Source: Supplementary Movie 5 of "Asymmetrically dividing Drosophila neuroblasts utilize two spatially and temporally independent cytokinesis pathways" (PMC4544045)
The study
The authors film neuroblasts, the neural stem cells of the fly, in intact dissected larval brains, and test what the mitotic spindle, cortical polarity proteins and Survivin, a component of the chromosomal passenger complex, each do in cytokinesis.

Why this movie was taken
It shows a third-instar larval neuroblast mutant for survivin (scpo Z2775 over a deficiency), for comparison with a wild-type movie. This temperature-sensitive allele was chosen because it disrupts Survivin from anaphase onwards but not before; mutants were kept at 29 °C for up to 20 h before imaging. Green is Sqh::GFP (Myosin regulatory subunit, marking the cell cortex and contractile ring); white is mCherry::Jupiter (spindle and microtubules). The caption notes that this neuroblast contains multiple centrosomes. The caption describes a merged view beside a single Myosin channel, but the frames seen show only the merged view. Spinning-disc confocal, one frame every 45 s; printed clock (h:mm:ss) runs from 0:00:00 to 0:44:21. Scale bar 5 µm. Neighbouring brain cells are also visible.

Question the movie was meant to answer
How do Myosin, the microtubules and the shape of the cell change over time in a neuroblast lacking normal Survivin function?

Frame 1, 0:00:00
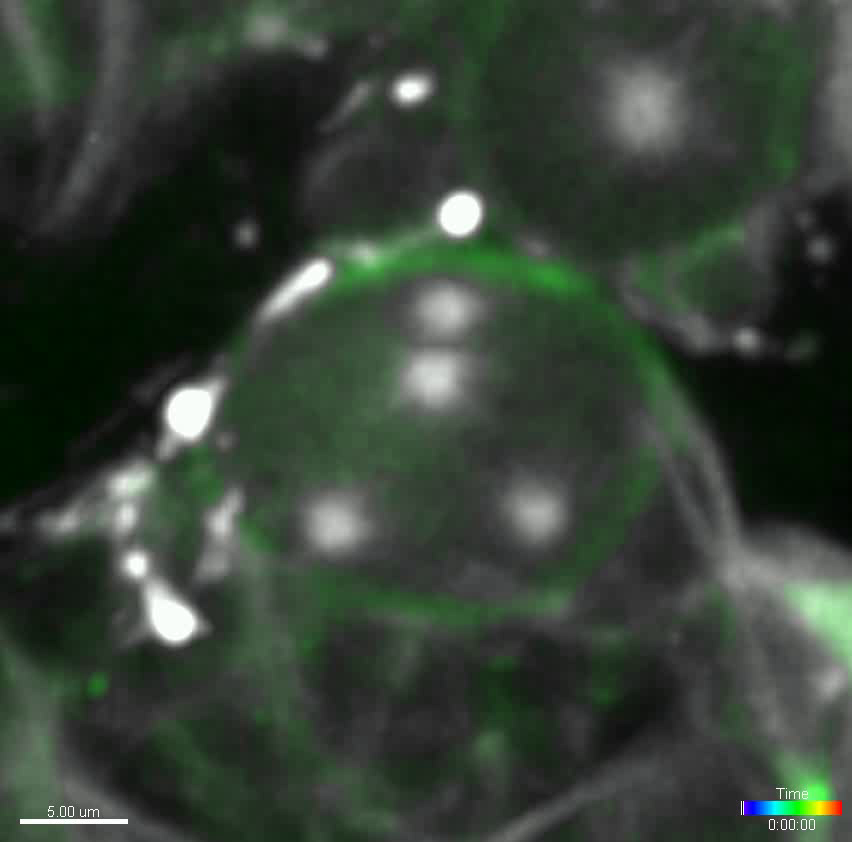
The large cell in the centre is a neuroblast, the stem cell of the fly brain, which normally divides into a big self-renewed neuroblast and a small ganglion mother cell. In wild type, two centrosomes build one bipolar spindle. At anaphase, Myosin clears from the poles and gathers into a contractile ring, placed by both cortical polarity and the spindle. Survivin belongs to the chromosomal passenger complex, which moves from chromosomes to the central spindle at anaphase and helps Myosin form and keep the ring there. Because this allele fails from anaphase onward, the movie tests what Myosin can do when that spindle-based cue is impaired.

The cell has not yet built a spindle. Jupiter marks four separate microtubule asters, two close together under the outer cortex and two apart on the opposite side, with no spindle fibres between them, so it is probably in late interphase or prophase. Four centrosomes, in a cell nearly 20 µm across where the study's wild-type neuroblast is about 11 µm, suggest that an earlier division failed during the hours at 29 °C, probably leaving it polyploid. Myosin lines most of the cortex, without a ring or furrow. It is about twice as strong beside the paired asters as elsewhere, though adjoining cells may add signal there, and only indistinct along one lateral side.

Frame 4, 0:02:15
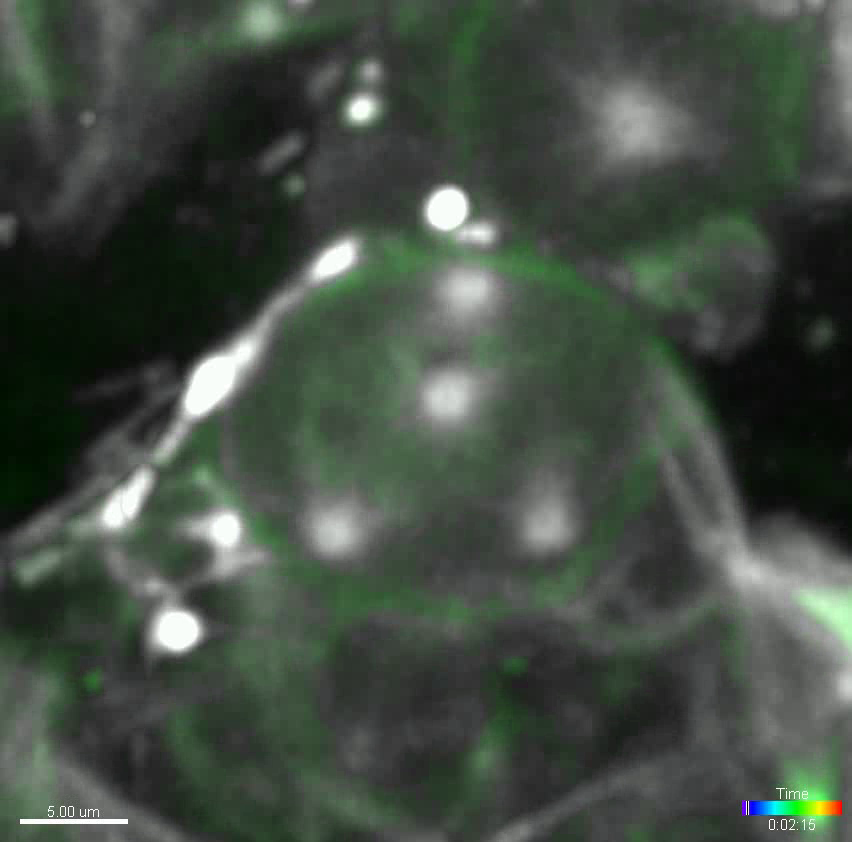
The neuroblast is moving its paired centrosomes apart, as cells do in prophase before building a spindle. The two asters under the outer cortex go from about 3 to 5 µm apart, mostly in the first 45 s, with one ending close to the cortex and the other deeper in the cell. Motors sliding antiparallel microtubules, or dynein pulling from the cortex, could drive this, but the movie cannot say which. The other two asters barely move, and all four remain separate with no fibres joining them, so this cell is still organising four potential poles instead of two.

Myosin weakens steadily along the outer cortex, to a little over half its starting level, while its diffuse signal inside the cell barely changes. Some Myosin has probably left this part of the cortex, evening out its distribution before metaphase, although a small focus shift or movement of adjoining cells could contribute. There is no furrow, and Survivin's anaphase role is not yet being tested.

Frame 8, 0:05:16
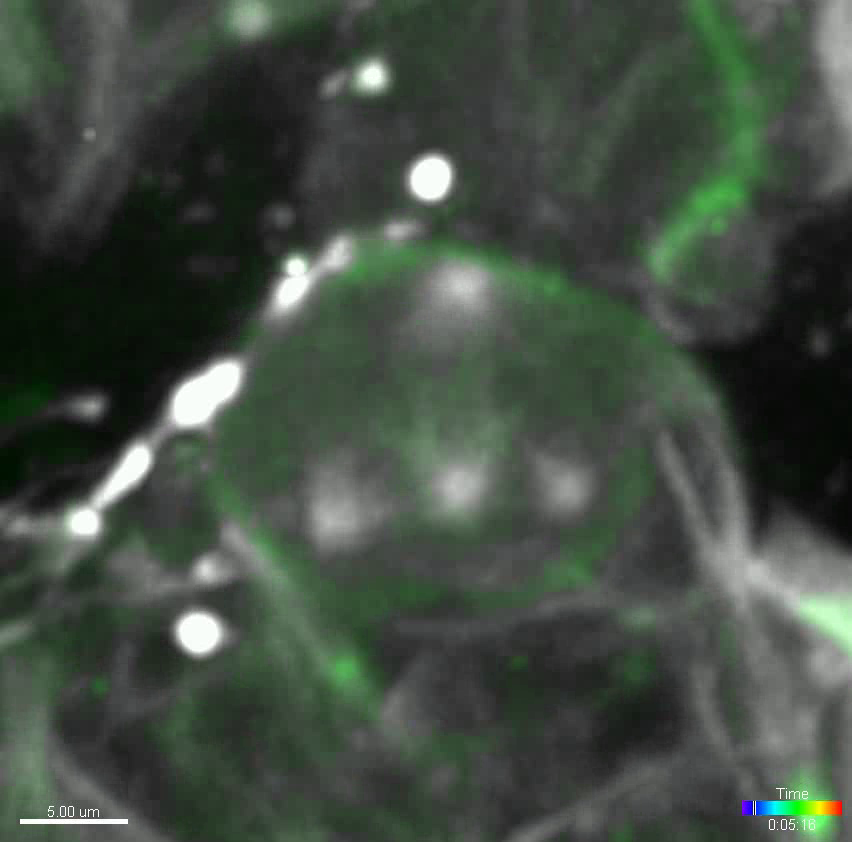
The neuroblast is still separating its centrosomes before metaphase, and the arrangement is becoming lopsided. One of the paired asters stays just beneath the outer cortex while its partner crosses the cell, steadily widening their gap from about 5 to 9 µm at roughly 1.4 µm/min. The moving aster now lies between the other two, leaving three potential poles facing one. Such unequal movement suggests that the outer centrosome is tethered to the cortex, as the apical centrosome is in wild-type neuroblasts, while motors push or pull its partner away; cell polarity is not labelled here.

A faint haze of Myosin and microtubule signal now occupies the space between the outer aster and the inner three. It could be early spindle assembly as the nuclear envelope opens, but no distinct fibres are resolved.

Myosin remains on the outer cortex, so the earlier weakening has not continued. The cell has no furrow or ring.

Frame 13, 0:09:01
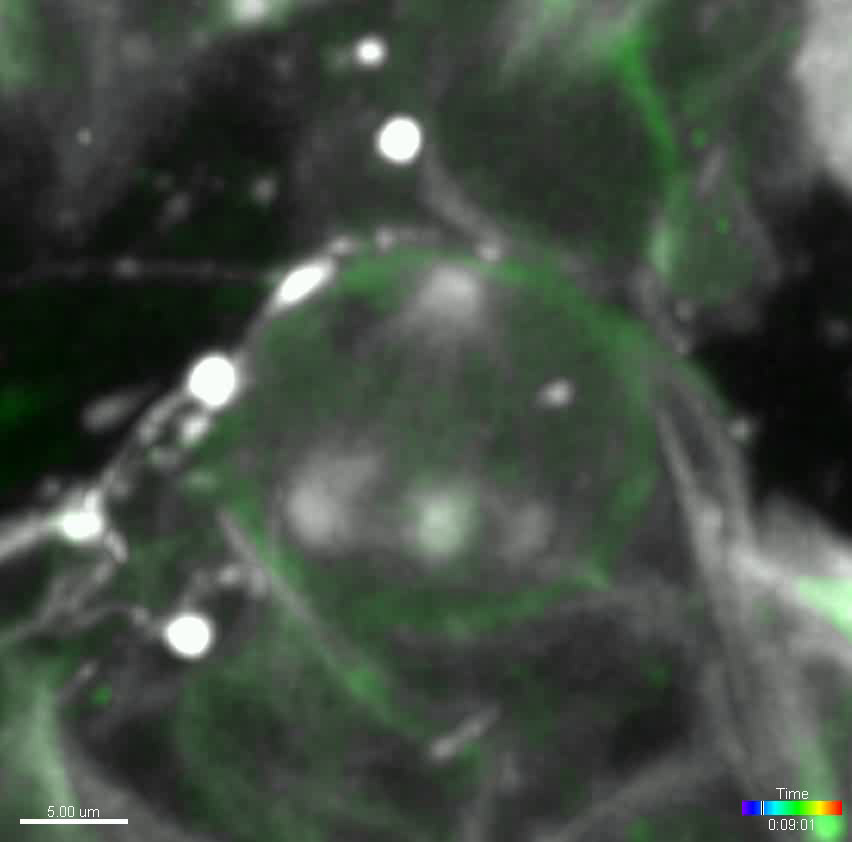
The neuroblast seems to be turning from moving its centrosomes to building spindle microtubules, as in prometaphase. The outer aster stays under its cortex and its partner soon stops retreating: their gap widens to about 11 µm, mostly in the first minute, then holds. Jupiter now shows a faint fan reaching inward from the outer aster, and the neighbouring inner aster broadens into the cell. Both suggest microtubules growing toward chromosomes, which are unlabelled, but no complete spindle is visible. The outer two of the three inner poles draw about 1 µm closer, possibly an early step in pole clustering.

A small, compact Jupiter spot appears near the lateral cortex at about 0:07:30, lies nearly 6 µm deeper 45 s later, then drifts back about 2 µm. It carries no aster and moves much faster than the centrosomes, so it is more likely a microtubule fragment or a passing neighbour's process than a fifth centrosome.

Myosin now traces the inner cortex more clearly as the cell becomes slightly rounder, consistent with mitotic rounding. From 0:06:00 Sqh signal also overlies the middle inner aster, at or slightly above the level of the cytoplasm around it, while the other three asters stay Sqh-poor. With no equatorial band or furrow, anaphase has not begun.

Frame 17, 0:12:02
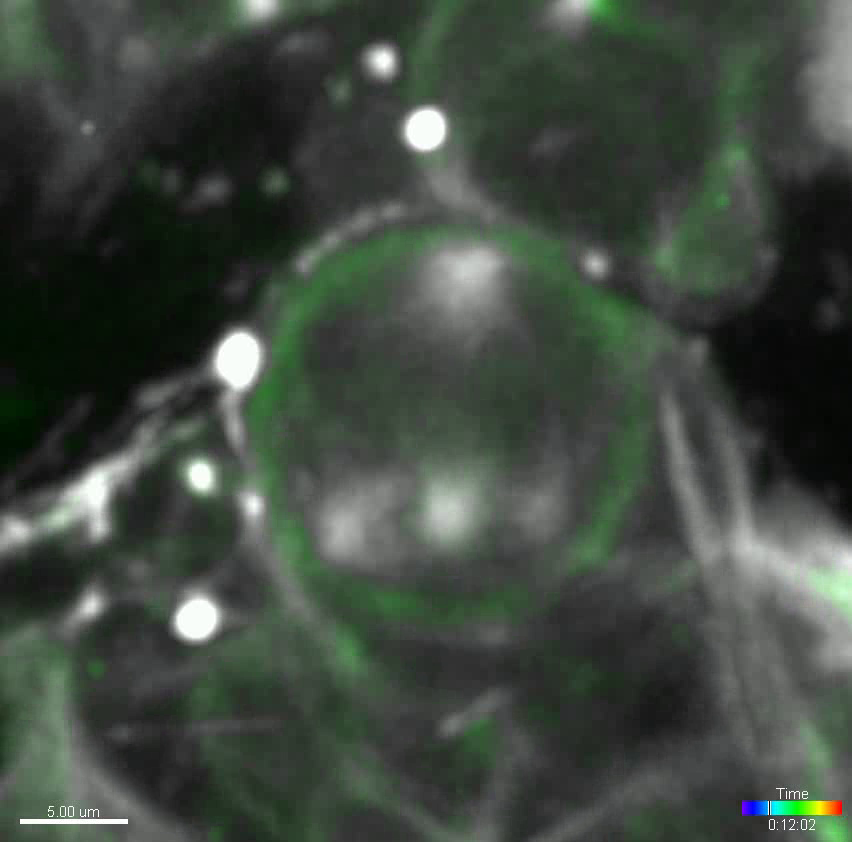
The neuroblast has rounded up and is assembling a multipolar spindle, consistent with prometaphase. It goes from about 20 by 17.5 µm to nearly circular, about 18.5–19 µm across, while Myosin forms a more even, continuous cortical layer, clearest along the side that was faint before. Cortical tension from actomyosin and osmotic swelling round mitotic cells in other systems, and probably do so here. Early cortical Myosin recruitment therefore still works, as expected of an allele that fails only from anaphase.

The outer pole and its middle inner partner stay about 11 µm apart, suggesting balanced forces. Jupiter strengthens in the outer pole's inward fan, and faint fibres reach back from the inner side, leaving a dim zone between them where the unlabelled chromosomes may lie. The three inner poles remain separate, so clustering is incomplete.

The small Jupiter spot vanishes within 45 s; it may have left focus or joined the nearest inner aster, so a fifth pole remains unproven. There is no equatorial band or furrow.

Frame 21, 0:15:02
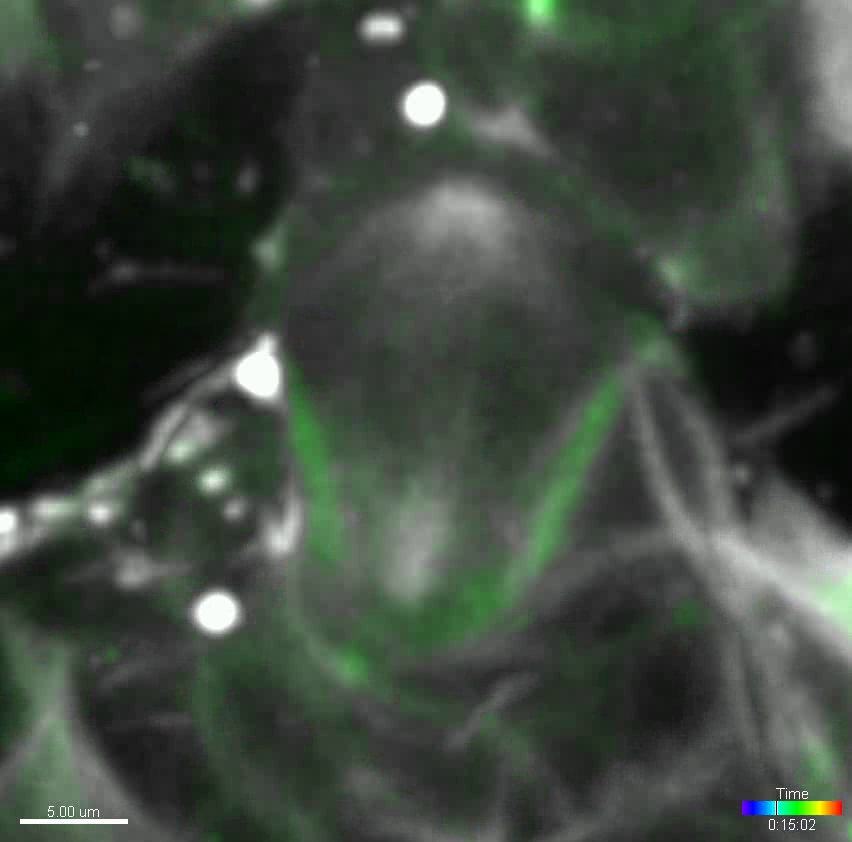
The neuroblast has probably entered anaphase and broken its cortical symmetry. After about 0:12:47 its two main poles move apart from roughly 11.5 to 16 µm, near 2 µm/min, suggesting spindle elongation, although chromosomes are unlabelled. The flanking inner asters fade while the middle one persists, so the visible spindle becomes essentially bipolar; the extra poles may have clustered or left focus.

Myosin has already thinned to about half over the outer cortex by 0:13:32, as the poles start to part, and is nearly gone there by 0:14:17, while it remains along the sides and inner end. The cell then lengthens from about 18.5 to 23 µm: its Myosin-poor outer half expands into a broad dome, and its Myosin-rich inner half narrows into a cone. Lower tension outside and contraction inside probably drive this. Wild-type neuroblasts also clear apical Myosin first, about 20 s after anaphase onset and under polarity cues (PMC5680339), so the outer side is probably apical and this step survives the Survivin defect. Myosin forms a broad cup, strongest along the sides, with no narrow ring yet.

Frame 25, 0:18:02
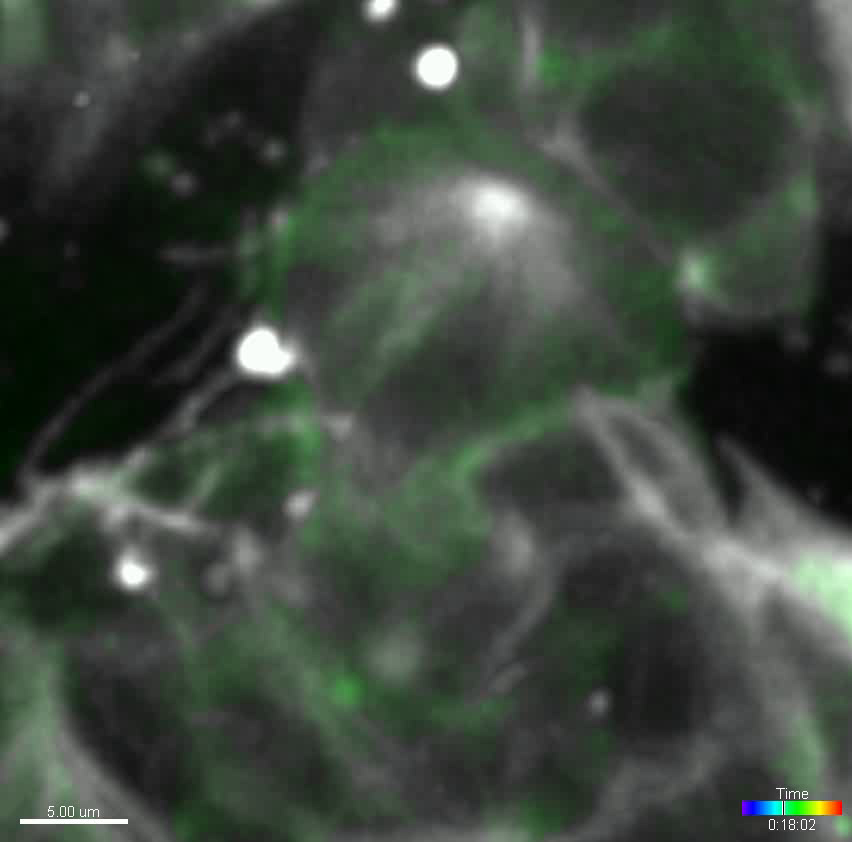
The neuroblast starts to pinch toward its inner side, then stalls. Its waist narrows from about 11 to 6 µm, nearly all in the first 45 s, is tightest at 0:16:32, then eases to about 7 µm. By 0:16:32 the likely poles have separated from about 16 to 22 µm and the inner aster enters a smaller bulge beyond the waist, so anaphase elongation and asymmetric furrow placement still work. In the study's wild-type movie the ring closes about 3 minutes after the apical cortex clears; here nearly 4 minutes have passed with the waist still open.

Myosin drives much of this from the flanks. Its rim at the inner end is no longer visible by 0:15:47, roughly a minute after the outer cortex cleared, close to the normal delay (PMC5680339). One flank folds sharply inward while the other stays steep, and Myosin spreads through the waist and along the flanks instead of focusing into a narrow ring. By 0:18:02 it has thinned along the flanks, while a layer has returned around the outer dome from about 0:17:17.

Microtubules cross the waist at 0:15:47, but later fan mainly from the brightening outer aster, with one bundle to the side and no compact midzone at the furrow, where wild type shows a dense rod. This fits a weak central spindle that fails to focus Myosin, as expected without Survivin, although focus drift could hide some fibres.

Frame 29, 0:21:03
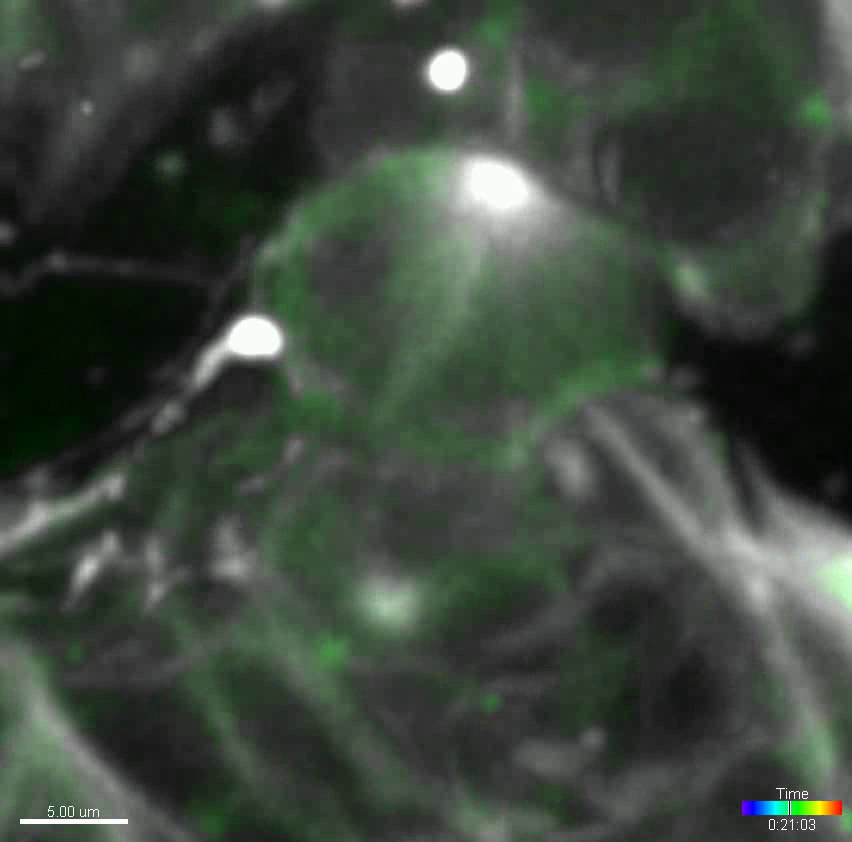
The neuroblast has ended its anaphase push and is losing ground on the furrow. The waist, stalled near 7 µm, widens to roughly 8 µm, mostly because the deeply folded flank draws back outward. The inner bulge meanwhile rounds and broadens to about 12 µm, probably as cytoplasm passes through the open waist and its cortex relaxes.

Myosin stays strong along that retreating flank and only faintly spans the waist, without condensing into a compact ring. It also becomes clearer around part of the outer dome from about 0:20:18. Dividing wild-type neuroblasts also send Myosin from the ring back to the polar cortex once the ring is half closed (PMC10238489), so this return is probably on schedule; what is abnormal is that the waist is still wide open when it happens. Faint signal across the waist could be out-of-focus furrow cortex, so complete regression is not shown.

The poles stop separating, at about 20–21 µm. Both asters brighten, and the outer one now sits against its cortex. Microtubules fan toward the waist, one bundle ending near it, but no compact midzone appears, strengthening the case for a poorly organised central spindle. Dark Myosin-poor areas in both halves, about 4 µm wide in the outer and 10 µm in the inner, may be reforming nuclei, though DNA is unlabelled.

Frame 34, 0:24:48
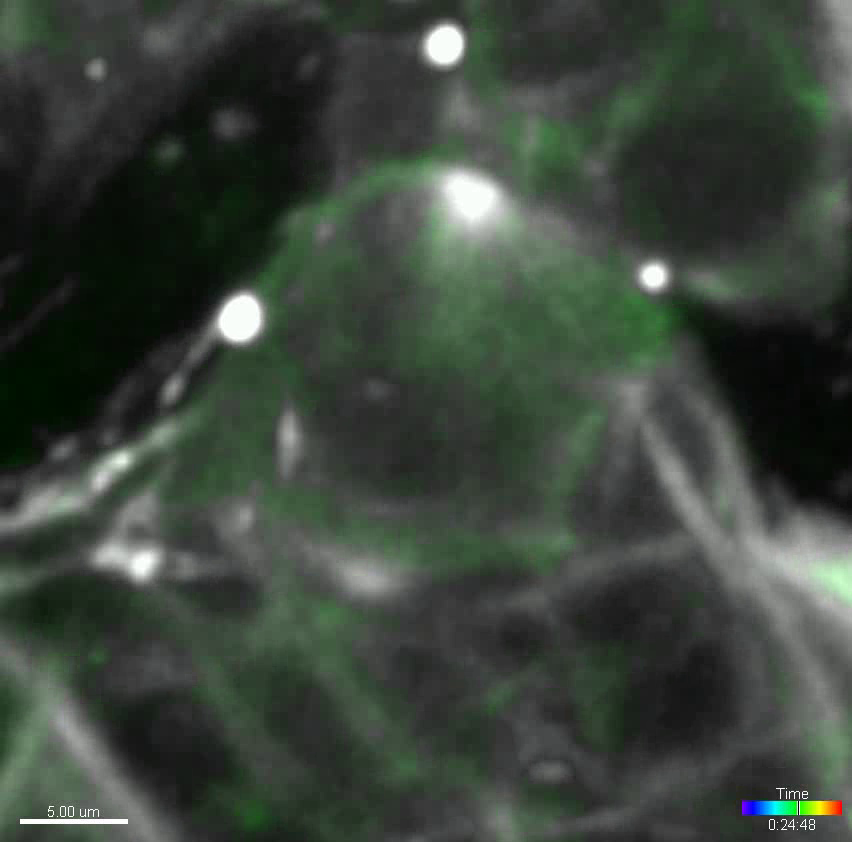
The neuroblast is failing cytokinesis: its furrow regresses and the two halves become one broad compartment again. The deeply folded flank unfolds fastest between 0:21:48 and 0:23:18, and the waist widens from about 8 to roughly 13–14 µm. The faint Myosin across it disappears, so that signal was probably out-of-focus furrow cortex rather than a partition. Myosin remains along the unfolded flank and outer dome, and gathers into a bright patch at the lateral corner where the flank meets the dome, but forms no ring. Without Survivin to help retain Myosin at the equator, cortical tension and cytoplasmic pressure can probably push the furrow open.

The dark area in the outer half extends inward and, from 0:23:15, is continuous with the larger one in the inner half, so one dark region spans the former waist. Reforming nuclei have probably come together there, though DNA is unlabelled. It is the best evidence that the halves share one cytoplasm, although a focus change may exaggerate the sudden merging.

The asters end up about 18 µm apart, down from 20. The outer one shrinks and its fibres blur into a short haze, consistent with spindle disassembly on mitotic exit, while the inner one keeps its brightness. The Myosin-lined inner margin draws back some 3–4 µm past the inner aster, which hardly moves and by about 0:24:00 lies just beyond that margin. It may sit in a thin remnant of the inner half or in a neighbour, so its place in this cell is uncertain.

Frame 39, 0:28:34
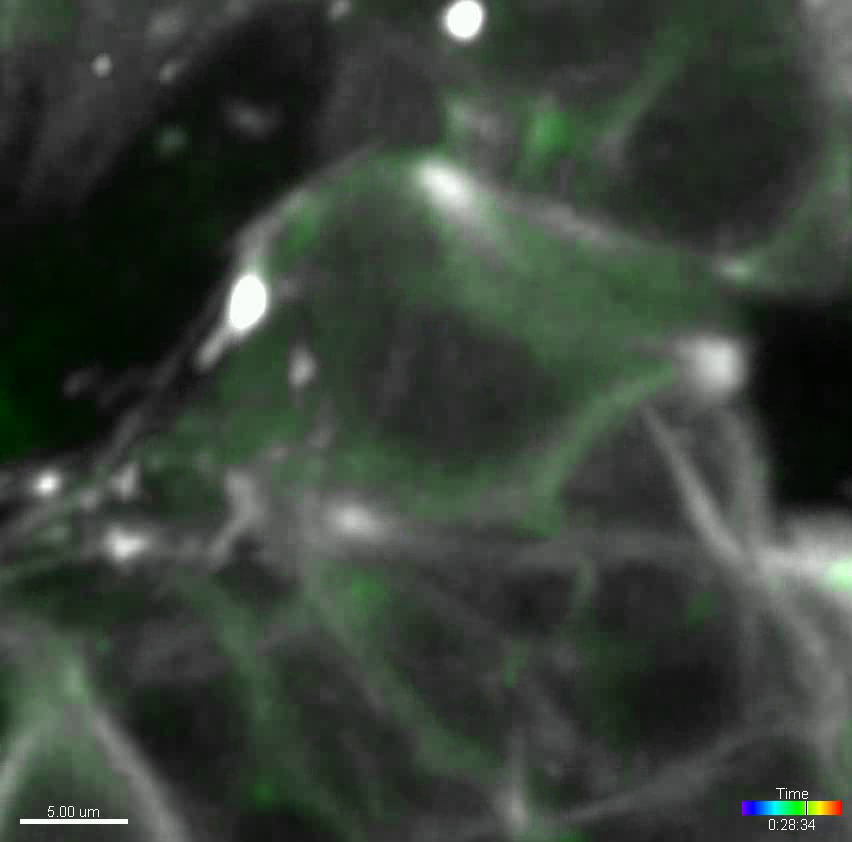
The neuroblast settles into an undivided, interphase-like state, confirming that cytokinesis has failed. The two halves stay joined and no new furrow forms. The cell loses its mitotic roundness, shortening along the old division axis from about 19 to 17 µm while spreading sideways and moulding against its neighbours, as expected when cortical tension drops after mitosis.

Myosin fits this relaxation: it fades from the outer dome, the lateral corner and the swollen flank, leaving mainly diffuse cytoplasmic signal and a smooth layer along the formerly folded flank. A single dark region about 9 µm wide becomes better defined near the cell's centre, probably a large nucleus or several abutting nuclei, since DNA is unlabelled.

The outer centrosome remains at the cortex, its microtubules narrowing into a slanted tuft, while the inner aster, still just beyond the Myosin-lined margin, comes within about 16 µm. A Jupiter focus brightens at the cell's lateral tip. It can be followed back to 0:19:30 on the far side of the Myosin-lined flank, sliding outward as that flank unfolded, so it is more likely a centrosome or process of a neighbouring cell than a further centrosome of this one.

